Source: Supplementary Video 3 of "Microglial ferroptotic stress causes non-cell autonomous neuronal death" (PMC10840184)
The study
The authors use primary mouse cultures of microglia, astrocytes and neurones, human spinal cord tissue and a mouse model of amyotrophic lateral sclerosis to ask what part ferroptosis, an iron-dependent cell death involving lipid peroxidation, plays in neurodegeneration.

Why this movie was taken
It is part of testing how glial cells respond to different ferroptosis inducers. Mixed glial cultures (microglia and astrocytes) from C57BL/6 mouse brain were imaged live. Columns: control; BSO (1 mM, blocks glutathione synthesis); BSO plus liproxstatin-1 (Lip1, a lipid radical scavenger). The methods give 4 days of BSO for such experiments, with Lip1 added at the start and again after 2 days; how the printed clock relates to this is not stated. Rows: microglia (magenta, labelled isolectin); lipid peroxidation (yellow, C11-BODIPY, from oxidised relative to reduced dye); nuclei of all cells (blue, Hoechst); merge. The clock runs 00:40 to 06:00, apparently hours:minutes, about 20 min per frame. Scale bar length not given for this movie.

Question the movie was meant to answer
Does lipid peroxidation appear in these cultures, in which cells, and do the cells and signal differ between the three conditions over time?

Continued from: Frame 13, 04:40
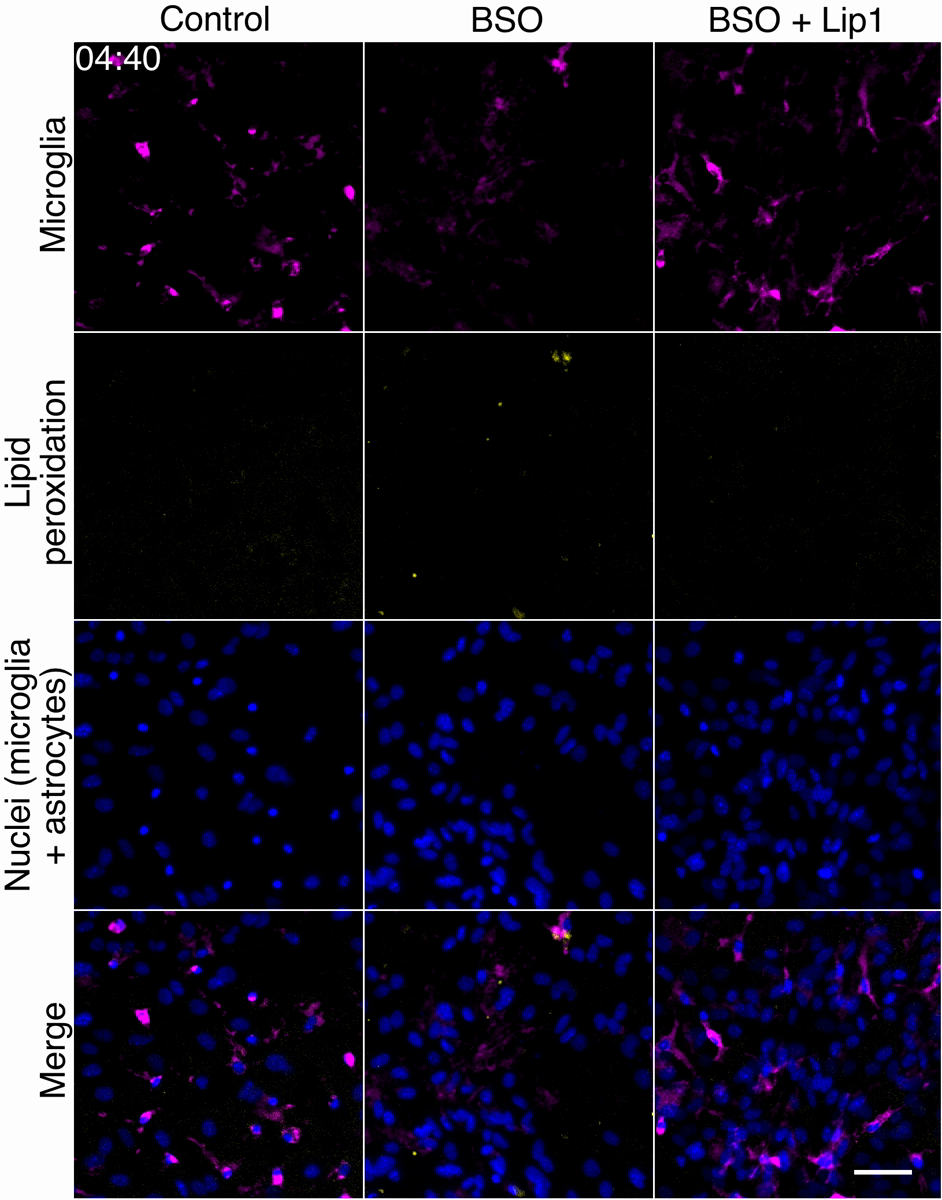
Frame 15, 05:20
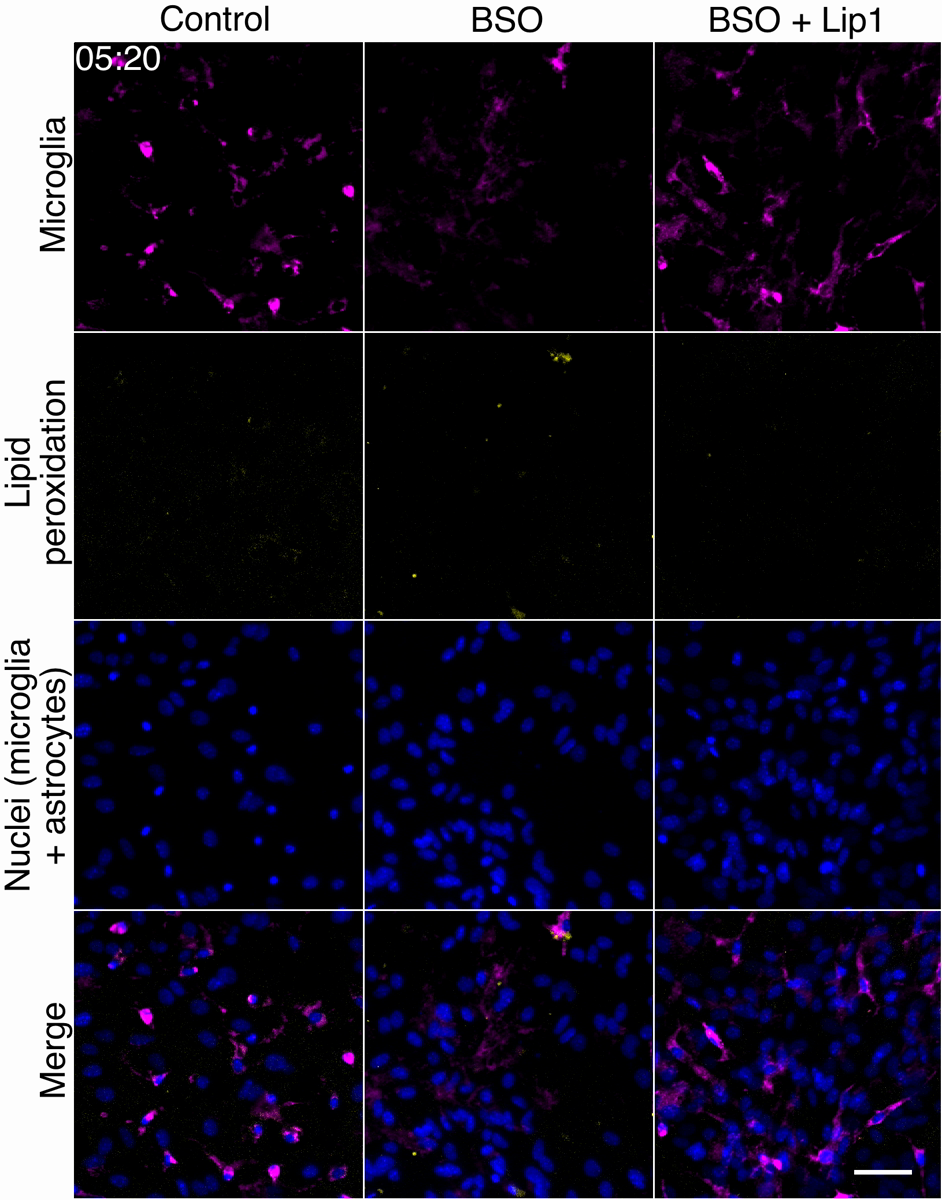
The oxidised BSO microglial cell pauses but keeps reorganising its lipid store. Its nucleus hardly advances, while its two C11-BODIPY clusters, still distinct 20 minutes ago, become linked by puncta into a ragged band along the lower side of the cell body. The lobe end still holds about a third of the signal, so the clusters are joined rather than remixed, which fits lysosomes or droplets moving as the cell reshapes, without spread to its neighbours. Its tail stays a thin, beaded strand of about the same reach. The faint isolectin nearby brightens in place into a fibrous mesh over presumed astrocytes; calling all of it microglial debris now looks too firm, since weak lectin binding to astrocytes or matrix is possible.

Lip1-treated microglia continue to elongate: the spot-bearing cell narrows into a spindle, and two at lower right stretch into long, thin shapes. Its oxidised spot brightens again in place, so the earlier dimming was not clearance, and oxidation is still only in isolated specks. Controls reshape modestly. Their faint oxidation keeps rising within microglial outlines, to about six times the background between cells, so it is not ratio noise alone, but it remains far weaker than in the BSO cell.

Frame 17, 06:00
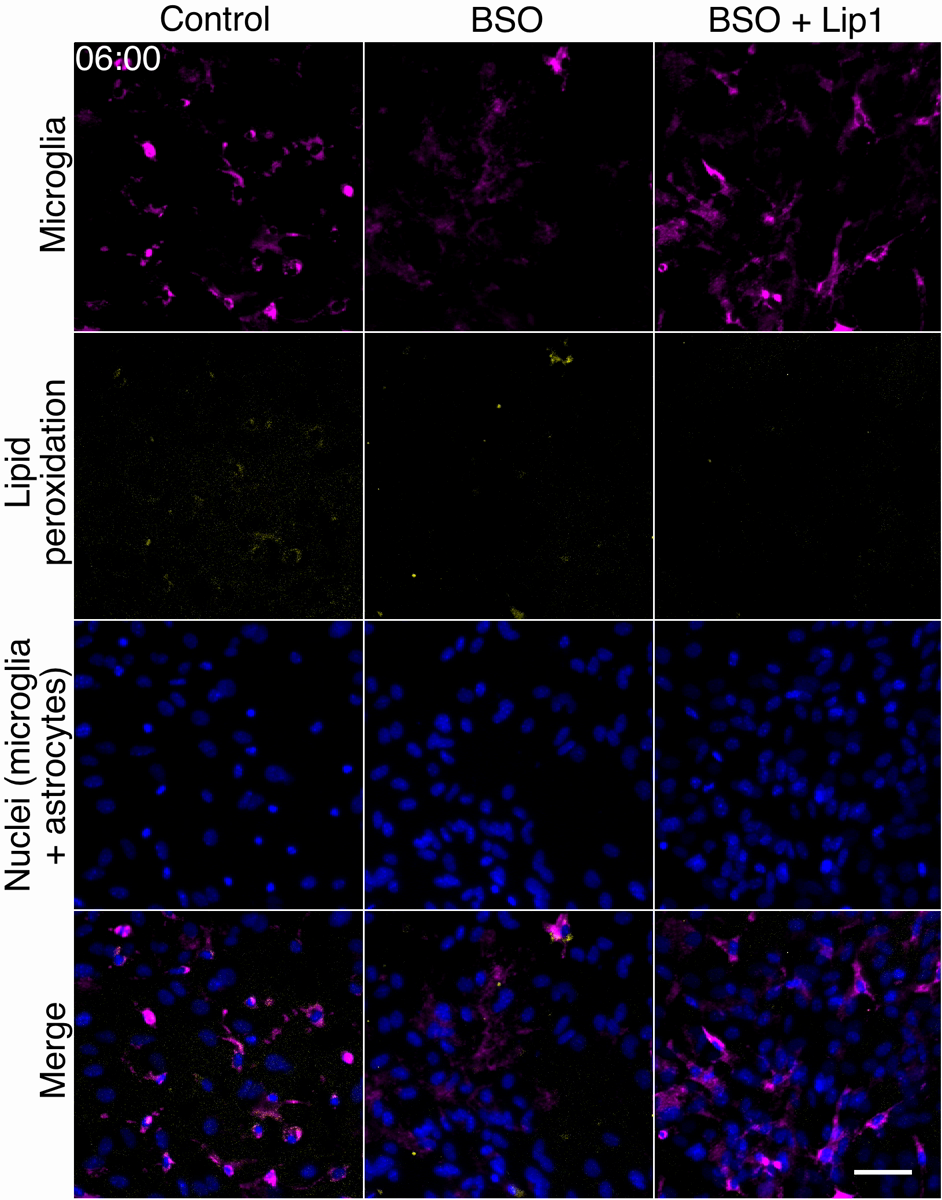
Control microglia now show a weak but real C11-BODIPY oxidation signal that can be seen directly: over 40 minutes it doubles and forms arcs and rings matching isolectin outlines around nuclei. The background speckle doubles too, so this is the growth of an enrichment already present for an hour or more, not a sudden event. Repeated illumination may be oxidising the dye in these cells, or their own lipid metabolism may be raising the ratio. They keep crawling and show no obvious death. Lip1-treated microglia show no oxidation along their outlines, only isolated specks including the persistent spot, while remodelling: an upper one changes from a long strand into a broad, branched body. That contrast fits radical trapping, though these cells also received BSO.

The oxidised BSO microglial cell survives to the end. Its puncta spread into a looser arc along its lower margin, now split about evenly between lobe and nuclear side. It also halts its advance: the leading process draws back from the edge of the field and the nucleus slips slightly backward, while the thin tail remains. The surrounding nuclei remain intact. The movie therefore supports a selective microglial effect of BSO, but shows no ferroptotic rupture; the sparse microglia in this field were already so when it began.

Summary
Glutathione fuels GPX4, which detoxifies lipid hydroperoxides. BSO starves this system, while Lip1 traps radicals without restoring glutathione. At 00:40 the BSO field already holds few clear microglia, and the brightest coincides with strong C11-BODIPY oxidation. That round cell elongates (02:00), extends a leading process past its nucleus (02:40) and migrates about two nuclear diameters by 04:40, its oxidised lipid first collected in a patch behind the nucleus (03:20). The patch divides into two clusters of puncta (04:40), which become a loose arc along the lower margin by 06:00, when the cell draws back slightly. It never ruptures. Its total oxidation falls by more than half, but a motionless oxidised patch in the same field also loses nearly half, so the fading is no sure sign of repair. Surrounding nuclei, presumably astrocytic, stay intact.

Lip1-treated microglia are numerous from the start, with oxidation limited to rare specks, one of which stays in its cell throughout, and become increasingly branched. Control microglia crawl and reshape while a faint oxidation signal builds up within their outlines, detectable on averaging from about 04:00 and plain to see by 06:00. Isolectin brightening probably reflects continued label binding and uptake as well as cell spreading.

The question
The movie answers it partly. Lipid peroxidation is strong in one BSO microglial cell from 00:40 onward and almost absent with Lip1, while presumed astrocytes show no clear signal. The dye could have shown one: in the authors' RSL3 movie (Supplementary Video 1), the highest dose makes the layer between microglia oxidise strongly. A second, smaller oxidised patch and the isolated BSO spots have no certain cell of origin. Microglia are sparse in BSO but numerous in control and Lip1 at 00:40, which fits selective vulnerability and rescue, and microglia were also the most ferroptosis-sensitive cells in other primary cultures (PMC9469838). However, the loss precedes the movie, each condition has one field, nuclear density differs about twofold, and astrocytes are unmarked. No ferroptotic death is seen. Weak oxidation in control microglia but not with Lip1 complicates the contrast.

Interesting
1. The oxidised BSO microglial cell survives and migrates for over five hours while its signal moves as puncta, passing from the core into a side lobe with little change in total between 04:00 and 04:40. It may sequester oxidised lipid in lysosomes or droplets, or have engulfed debris from dead neighbours. Survival is fairly certain, the compartment is a guess. Lysosome and droplet markers with C11-BODIPY, plus a death dye, would test this.

2. Microglia given BSO plus Lip1 become more branched and irregular than controls, and longer at 04:40, although they are not more elongated in proportion and the length difference is small by 06:00. Lip1, residual glutathione stress or the denser astrocyte layer could cause this. The shape difference is modest and its cause uncertain. Lip1 alone, matched densities and blinded morphometry across cultures would separate these.

3. Weak oxidation builds in control microglia, about five to six times background within their outlines from 04:40. It recurs in untreated microglia of Supplementary Video 2, where Lip1-treated columns (with other inducers) stay nearly dark, but in Supplementary Video 1 the control signal peaks near 02:00 and then fades despite continued imaging. Illumination may oxidise dye in microglia, perhaps because of their iron or oxidase activity, yet light alone does not explain that decline; dye loading may also matter. I am confident in the signal, not its cause. Unilluminated sister fields, lower light doses and control plus Lip1 would test it.

